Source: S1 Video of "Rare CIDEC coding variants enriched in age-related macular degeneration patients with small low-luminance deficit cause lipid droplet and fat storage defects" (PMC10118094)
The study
The authors compare the genomes of patients with neovascular age-related macular degeneration who have a small or a large loss of vision in dim light. They then test in cultured cells what coding variants of one candidate gene, CIDEC, do to lipid droplets, the organelles that store neutral fat.

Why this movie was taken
It is the wild-type reference for live imaging of lipid droplets. Mouse 3T3-L1 pre-adipocytes were transiently co-transfected with human wild-type CIDEC tagged with GFP (green) and human PLIN1 tagged with mCherry (red). PLIN1 is a lipid-droplet-associated protein, used here to track individual droplets; overlap of the two colours looks yellow. Cells were given 200 µM oleic acid to induce droplet formation. Imaging was by spinning disk confocal microscope in an environmental chamber. There is a single small cropped panel, 85 frames, about 5 min apart; the printed clock runs from 0 to 419 min. Scale bar 2 µm.

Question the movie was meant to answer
In cells expressing wild-type CIDEC, how do individual lipid droplets behave over several hours: do their number, size, positions and contacts with each other change, and if so, when and how fast?

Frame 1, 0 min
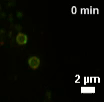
The pre-adipocyte stores incoming oleic acid as triglyceride in lipid droplets, each a neutral-fat core wrapped in a phospholipid monolayer that carries proteins. PLIN1 coats that surface and restrains lipolysis. CIDEC, in earlier work on adipocytes, gathers where two droplets touch and lets neutral lipid pass between them. Net flow runs from the smaller droplet, whose internal pressure is higher, into the larger, so the small one shrinks away over minutes to hours without an abrupt merger. The movie tests whether droplets carrying wild-type CIDEC meet, pair and grow this way.

At the start, two droplets, each roughly 1.6 µm across, carry both PLIN1 and CIDEC as rings around unlabelled cores, as expected for surface proteins on stored fat. They are similar in size and lie about 2 µm apart edge to edge, so they cannot yet be exchanging lipid directly. CIDEC already concentrates in a patch on one flank of the upper droplet, while PLIN1 is more even. That patch may mark contact with a small or out-of-focus droplet, or just CIDEC clustering; no partner is resolved there. Fainter puncta nearby are probably smaller or out-of-focus droplets. The neighbouring region in the close-up holds no detectable labelled droplet.

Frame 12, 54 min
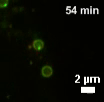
The two droplets keep their separate stores of fat through this hour. Each stays about 1.6 µm across, with no contact and no sign of net lipid transfer. They travel more than 2 µm in roughly the same direction, and their edge-to-edge gap narrows from about 2.1 to 1.0 µm by 14 min before widening unevenly to about 2.4 µm. The shared motion probably reflects cytoplasm or cell movement, or stage drift, while the changing gap shows some independent motion, perhaps transport or jostling.

CIDEC on the upper droplet keeps reorganising: its patch shifts around the surface, shows as two foci from about 19 to 34 min, and is a single bright focus at 54 min. Without a resolved partner, this favours mobile CIDEC clusters or droplet rotation, although tiny attached droplets remain possible. The lower droplet stays more evenly coated. A punctum carrying both proteins, probably a small droplet, lies beside the upper one from about 39–44 min, not clearly touching. A third, larger droplet shows its edge at the border of the field from 9 min and bears a CIDEC focus at 54 min.

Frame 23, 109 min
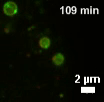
The two droplets come close but do not pair. Their gap falls from about 2.4 to 1.3 µm by 75–79 min, reaches about 0.7 µm at 99 min, and reopens to about 1.3 µm by 109 min. The lower droplet makes most of the approach, so drift alone cannot explain it; motor transport or cytoplasmic jostling probably contributes. Both droplets stay near 1.6 µm, with no sustained growth or shrinkage, as expected if lipid exchange requires contact. Proximity alone has not trapped them together.

CIDEC foci keep relocating on the upper droplet, sitting on opposite flanks at 75 min, and the lower droplet now develops transient foci too. None persists facing its neighbour, which supports mobile clusters or rotation over a fixed docking site. The filled-in look probably reflects focus nearer the droplet surface, and one-sided PLIN1 fringes may come from movement between channels. The third droplet, about 2 µm wide, moves fully into view with bright CIDEC foci but remains far from both.

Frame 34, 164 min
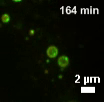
The two main droplets now stay close neighbours but still do not dock. Their gap shrinks from about 1.3 to 0.5 µm by 119 min, reopens to about 1 µm by 129 min, then narrows unevenly to about 0.4–0.5 µm by 164 min. They no longer separate as widely as in the first hour, so something may be confining them, such as a shared cytoskeletal or ER pocket, though chance is not excluded. Both remain about 1.6 µm across, so there is still no sign of net lipid transfer.

CIDEC keeps rearranging within minutes. At 155 min it forms bright patches on the same side of both droplets, not on the facing surfaces, so clustering does not require a visible partner. PLIN1 remains around both droplets. A smaller fourth droplet, about 1.2 µm wide, enters with a CIDEC patch but does not touch the third, which is leaving the field. Tiny puncta carrying both proteins come and go, probably partly through focus, without a resolved merger.

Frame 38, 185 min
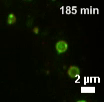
The two main droplets now move apart without having docked, so the confinement I suggested earlier looks weak or temporary. Their gap widens from about 0.5 to 1.0 µm by 169 min, holds, then grows to about 1.4 µm at 179 min and 2.3 µm at 185 min. Both stay near 1.6 µm, so neither has visibly gained lipid from the other.

The upper droplet instead may be engaging a much smaller partner. A punctum with both proteins approaches it, and at 174 min CIDEC forms an arc on the side facing the punctum. By 185 min a CIDEC-rich bud protrudes there, probably this punctum attached. Absorbing such a tiny droplet would enlarge the host too little to measure, so transfer remains unproven.

The fourth droplet shows a similar hint: a small punctum lies against it at 179 min, and at 185 min it looks elongated with two CIDEC foci. Overlap in depth could mimic both contacts.

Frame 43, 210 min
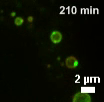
CIDEC on the lower droplet gathers abruptly into one compact focus, the most contact-like arrangement so far. It was spread around the droplet through 204 min, but by 210 min it is very bright on the flank facing away from the upper droplet. The rest of the rim has lost about a third of its CIDEC signal, while PLIN1 still encircles it and the droplet's total CIDEC is nearly unchanged. This favours existing CIDEC moving along the monolayer and becoming trapped, probably by self-association or at contact with a small droplet hidden within or behind the focus. No partner is resolved, and the host stays near 1.6 µm, so lipid transfer is not shown.

The two main droplets remain about 2–3 µm apart. The upper droplet's bud is gone by 190 min, so my suggested attachment was transient at most. The fourth droplet's small neighbour separates clearly by 194 min, then returns close by 204 min, which argues against stable docking. A larger droplet, about 2.5 µm wide, whose edge first showed below at 174 min, now comes further into view.

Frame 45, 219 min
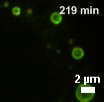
CIDEC's compact focus on the lower droplet is lost within about 5 min. By 214 min CIDEC again lines the whole rim alongside PLIN1, and it stays spread at 219 min. The rim regains signal as the focus vanishes, so the cluster probably dispersed back along the monolayer. A briefly attached CIDEC-rich particle that left, or droplet rotation, is less able to explain that recovery, though sampling every 5 min cannot exclude either. The droplet remains about 1.6–1.7 µm wide, so the "contact-like" focus of my last note was not a lasting contact and left no measurable lipid gain.

The two main droplets separate steadily, their gap widening from about 2.5 to 3.3 to 4.2 µm, which makes pairing less likely for now. CIDEC foci on the upper droplet still relocate between frames. The fourth droplet's small neighbour seems to press against it at 214 min but is clearly apart at 219 min, another encounter, or overlap in depth, without capture.

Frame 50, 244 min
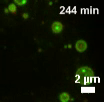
The two main droplets reverse course and approach again, still without docking. Their gap peaks near 4.9 µm at 225 min, then shrinks unevenly to about 2.7 µm, so the steady separation in my last note did not predict a lasting departure. Both stay near 1.6 µm and the larger droplet below near 2.5 µm, with no sign of net lipid transfer.

Two tiny puncta carrying CIDEC, probably small droplets, give a possible pairing. They sit about 2 µm apart through 234 min, are only 0.5 µm apart centre to centre at 239 min, and remain side by side at 244 min, about 0.5 µm from the lower droplet. They are still resolved as two, so they have not merged.

CIDEC foci keep moving on the large droplets. On the upper droplet, CIDEC sits along the rim at 239 min and in one central spot at 244 min, probably on the droplet's near or far face. This supports mobile clusters or rotation, though a small hidden partner is not excluded.

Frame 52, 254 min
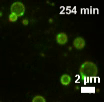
In the upper corner of the field, a 2 µm droplet and a 1.2 µm droplet form the best candidate pair so far. Their outlines overlap deeply at 249 min, too far for side-by-side contact, so they must partly lie at different depths. By 254 min they abut with CIDEC bright near the junction. Docking is possible, but the larger droplet has another CIDEC focus off the junction, and the smaller has not visibly shrunk, so lipid transfer is unproven.

The two main droplets keep approaching, their gap falling from about 2.7 to 1.4 to 0.9 µm, mostly because the upper one moves; both stay near 1.6 µm. The two tiny puncta beside the lower droplet move more than 1 µm apart, so the pairing I suggested earlier did not hold.

CIDEC clusters remain mobile: a bright patch on a 1.4 µm droplet at 249 min spreads around its rim by 254 min, while foci on the 2.5 µm droplet shift to the flank facing it across a clear gap.

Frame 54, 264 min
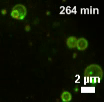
The two main droplets make their first apparent contact in this movie. Their gap closes from about 0.9 to 0.3 µm by 259 min, and by 264 min their outlines meet or slightly overlap. One shows a filled face and the other a clear ring, so they may sit at different depths rather than press together. CIDEC has not gathered at the junction: one droplet's focus is on its face and the other's lies just off the junction. Both remain near 1.6 µm, so this is at most a fresh encounter.

In the upper corner, the 1.2 µm droplet stays with its 2 µm neighbour but now projects within its outline, keeping its own coat and approximate size. Such persistence favours tethering over a chance pass, but not yet lipid transfer.

On the 2.5 µm droplet, two CIDEC foci shift together, staying roughly 1.3–1.5 µm apart, which suggests the droplet itself rotated.

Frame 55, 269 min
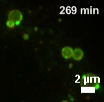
The two main droplets stay in contact for a second frame, but CIDEC still does not organise the junction. Their centres remain about 1.5 µm apart, close to one droplet diameter, along the same axis. Both now show rims, so real side-by-side contact looks more likely than at 264 min. The pair travels about 1.6 µm together, but a nearby punctum makes the same shift, so this is cytoplasm or cell movement or drift, not proof of tethering. Their weak CIDEC foci lie away from the junction and both remain near 1.6 µm, with no sign of lipid transfer.

The 1.2 µm droplet in the upper corner slides outward, its centre-to-centre distance from its 2 µm neighbour growing from about 0.7 to 1.3 µm, so any tether is loose. The host's bright CIDEC focus barely shifts relative to it, and may be a separate small droplet.

On the 2.5 µm droplet, the foci now sit 2.3 µm apart on opposite flanks, so I can no longer infer rotation alone; independent movement of the clusters is also possible.

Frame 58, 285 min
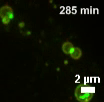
CIDEC now organises the junction between the two main droplets, the first convincing docking in this movie. At 269 min both rims carried CIDEC with only weak foci away from the contact. By 274 min one bright focus sits between the droplets, and it stays there through 285 min while the pair's axis turns by about 25°. The outer rims lose CIDEC and PLIN1 now dominates them, so CIDEC probably diffused along both monolayers and was trapped at the contact, perhaps by binding CIDEC across it. Accumulation thus followed apparent contact within about 10 min.

Both droplets remain near 1.6 µm, their centres 1.3–1.4 µm apart, so net lipid transfer is not yet visible. Equal sizes would give little pressure difference to drive it.

In the upper corner, the 1.2 µm droplet stays with its larger neighbour without clear shrinkage, while the bright CIDEC focus overlaps it and then lies beside it. On the 2.5 µm droplet, CIDEC forms an irregular patch over the face, with no resolved partner.

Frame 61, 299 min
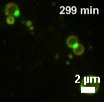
The two main droplets remain docked, and CIDEC holds the junction as the pair swings. Their axis turns back by about 15° by 289 min, then about 35° the other way by 299 min, yet the single bright CIDEC focus stays between them, so it is tied to the contact, unlike the wandering clusters before docking. This is now about 25 min of stable docking, with the centres still about 1.4 µm apart. A first hint of net transfer appears: the two were equal within error at 274–285 min, but by 294–299 min the upper droplet may be slightly wider, by about 0.1 µm. That is close to the measurement noise, so the flow, if real, is still slow, as near-equal pressures would predict.

In the upper corner, the 1.2 µm droplet slides around to abut its host by 299 min, unshrunk and without CIDEC gathering at their contact. The bright CIDEC focus instead keeps to the host's flank while the rest of the host's rim has thinned in CIDEC but not in PLIN1, the same pattern as at the docked junction; it may mark a small or hidden docked droplet. Nearby, a droplet of about 1 µm and a smaller punctum close from 1.5 to 0.8 µm between centres, so far only an encounter. The 2.5 µm droplet's CIDEC patch is no longer evident, but the scale bar covers part of it.

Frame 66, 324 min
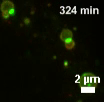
The docked pair now clearly passes net lipid from the lower droplet into the upper one. The upper, at most about 0.1 µm the wider at 299 min, leads by about 0.2 µm at 309 min and 0.4 µm by 319–324 min, when it reaches about 1.8 µm and the lower has narrowed to about 1.4 µm, gradually and without an abrupt merger. The donor loses roughly 30% of its estimated volume in 25 min. Their summed volume stays roughly constant, so this paired change fits transfer better than lipolysis or a focus change. PLIN1 brightens on the donor's outer rim by about a quarter and thins slightly on the recipient's, as expected if each droplet keeps its own PLIN1 while only fat moves. CIDEC stays at the junction throughout, broadening into a plaque about 1 µm across.

What set the direction is not visible: before contact the donor was, if anything, very slightly the larger. A size difference too small to resolve, or unequal surface tension, may have tipped it. The widening pressure difference should now speed the flow.

Below the pair, two tiny puncta close from about 1.2 to 0.6 µm by 314 min and appear as one brighter CIDEC spot at 324 min, either docked or overlapping. In the upper corner, the small droplet again partly overlaps its host, with no clear shrinkage. The approach of the 1 µm droplet and punctum produced no lasting docking.

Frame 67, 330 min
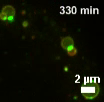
The docked pair probably keeps passing lipid from the lower droplet into the upper one, but one 5 min step is too short to measure the flow. The donor looks slightly smaller, about 1.3–1.4 µm against 1.4, while the recipient stays near 1.8 µm. CIDEC still forms a plaque about 1 µm across at the junction as the pair's axis turns by roughly 10°. PLIN1 still dominates the donor's outer rim, as expected if most of its CIDEC is held at the contact.

In the upper corner, the small droplet and the bright CIDEC focus swing around the 2 µm host in the same direction, by about 30° each. That favours rotation of one attached assembly over independent jostling, strengthening the case for tethering. CIDEC on the small droplet now brightens on the side toward that focus, without measurable transfer.

The two tiny puncta below remain one compact spot, either joined or overlapping in depth.

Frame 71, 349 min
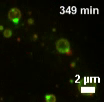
The docked pair has nearly finished its lipid transfer: the upper droplet has taken up most of the lower one's fat. Over 19 min the donor shrinks progressively from about 1.3 to 0.8 µm or less, while the recipient grows from about 1.8 to 2.0 µm. Two 1.6 µm droplets combined would make one of about 2.0 µm, which fits net transfer and argues against simple lipolysis. The donor has lost perhaps three-quarters of its volume since 330 min, without abrupt fusion. A slow start and a fast end is also what other cells show for CIDEC, read there as pressure-driven flow [PMC9989828].

The two surfaces do not seem to mix. PLIN1 on the donor's outer rim is about twice as bright by 344 min as it was when the droplets docked, while on the recipient's growing rim it has thinned by about a quarter. Each monolayer therefore probably keeps its own PLIN1 as fat passes between them, crowding it on the donor remnant.

CIDEC stays packed at the junction through 344 min, then by 349 min spreads along the recipient's adjoining rim, leaving a weaker focus, probably because the shrinking contact releases it.

In the upper corner, the 1.2 µm droplet departs unshrunk, to a gap of about 1.4 µm, so the tethering I favoured was at most temporary. The bright CIDEC focus remains with the host.

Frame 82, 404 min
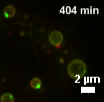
The recipient droplet has stopped growing measurably: it holds at about 2.0 µm for 55 min, close to the size expected from the two original droplets combined. The rapid phase of transfer therefore ended around 349 min. The donor does not disappear; a PLIN1-rich, CIDEC-poor remnant up to about 0.8 µm across stays attached and moves around with the recipient. It probably keeps surplus monolayer and PLIN1 after losing most of its fat, though any lipid left inside is unresolved.

CIDEC regathers into a focus at this contact at 354–359 min, then fades there by about 374 min and becomes nearly even around the recipient's rim. The rest of that rim does not brighten, and the pair's total CIDEC signal falls by about a quarter, so release onto the recipient, which I suggested, need not explain it alone; some CIDEC may leave, spread out of focus or bleach.

Elsewhere, one CIDEC focus circles a 1.5 µm droplet that does not change size. Another stays on the upper-corner host, which narrows slowly from about 1.9 to 1.8 µm. Its PLIN1 rim stays bright and mostly sharp, so focus alone explains this poorly. It may be losing fat through that CIDEC-rich spot to a partner hidden in depth, or by lipolysis; no recipient is resolved. The 1.2 µm droplet leaves the field without re-docking.

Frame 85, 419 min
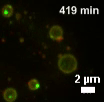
The completed transfer pair stays as it was, which supports reading 349 min as the end of net lipid flow. The recipient remains about 1.9–2.0 µm across, and its PLIN1-rich, CIDEC-poor remnant is still attached, now flattened along the rim. Weak CIDEC foci appear on the recipient's face, near the contact and then on the adjoining flank, without rebuilding a junctional plaque.

A punctum carrying both proteins, probably a tiny droplet, approaches the largest droplet. Its gap closes from about 0.9 to 0.3 µm, then it meets the rim by 419 min. CIDEC does not gather there, so this is only a fresh encounter. The compact CIDEC foci on three other droplets shift around or across their hosts without measurable growth.

Over seven hours, most encounters lapsed. The one clear transfer took about 85 min from apparent contact: CIDEC gathered within 10 min, a slow phase followed, and the last lipid emptied quickly, without abrupt fusion.

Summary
The pre-adipocyte stores oleic acid as fat in droplets coated with PLIN1 and CIDEC. Until about 259 min, the two main droplets, each about 1.6 µm wide, drift, approach and separate, widening by no more than about 5%, while CIDEC clusters form, move and disperse on their surfaces. They appear to touch at 264 min. By 274 min CIDEC gathers at the junction as it thins on both outer rims, probably by diffusing along the monolayers and becoming trapped, and it stays there as the pair swings. A size difference emerges at about 294–309 min, and by 324 min the upper droplet is about 1.8 µm and the lower about 1.4 µm. The donor then empties faster, to 0.8 µm or less by 349 min, as expected if its internal pressure rises as it shrinks. PLIN1 roughly doubles in brightness on the shrinking donor and thins on the growing recipient, so fat probably moves while each surface keeps its own PLIN1. The recipient reaches about 2.0 µm, close to the size of both droplets combined, and then holds. Junctional CIDEC fades by about 374 min, while a PLIN1-rich remnant stays attached to 419 min.

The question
The movie answers partly. Droplets move throughout and most contacts lapse, but one pair docks (264–274 min) and one member grows by gradual transfer, without abrupt fusion. Size changes are clear from about 309 min and fastest at about 324–344 min; the whole event takes about 85 min from first contact. The frames at 264, 274, 324, 349 and 419 min show it best. Total droplet number cannot be judged, because droplets enter and leave the small field and the focal plane. Typical rates cannot come from one clear event, and a GFP tag itself can slow transfer: in HeLa cells tagged Cidec worked about 15 times more slowly than untagged [PMC9989828]. Without a CIDEC-free comparison the movie does not prove that CIDEC caused it.

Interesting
1. The donor leaves a PLIN1-rich, CIDEC-poor remnant for about 70 min. It may be surplus monolayer that fails to merge, or a droplet with some fat left. I am confident it persists, unsure what it is. A neutral-lipid dye with correlative electron microscopy would tell.

2. The two droplets were equal within error when they docked, and the donor was, if anything, very slightly the larger before contact, yet flow ran one way. An unresolved size difference or unequal surface tension may have decided it. I am confident that no favouring size difference was visible, unsure of the cause. Three-dimensional imaging of many near-equal pairs would tell.

3. CIDEC forms bright foci without a resolved partner, including at 419 min on droplets that do not grow. One such host narrows from about 2.0 to 1.7–1.8 µm between about 324 and 419 min, so it may be a slow donor to a hidden droplet, or losing fat by lipolysis. I am confident of the foci, fairly confident of the narrowing, unsure of the cause. Fast z-stacks with a lipid dye, and mutants defective in self-association, would separate these.

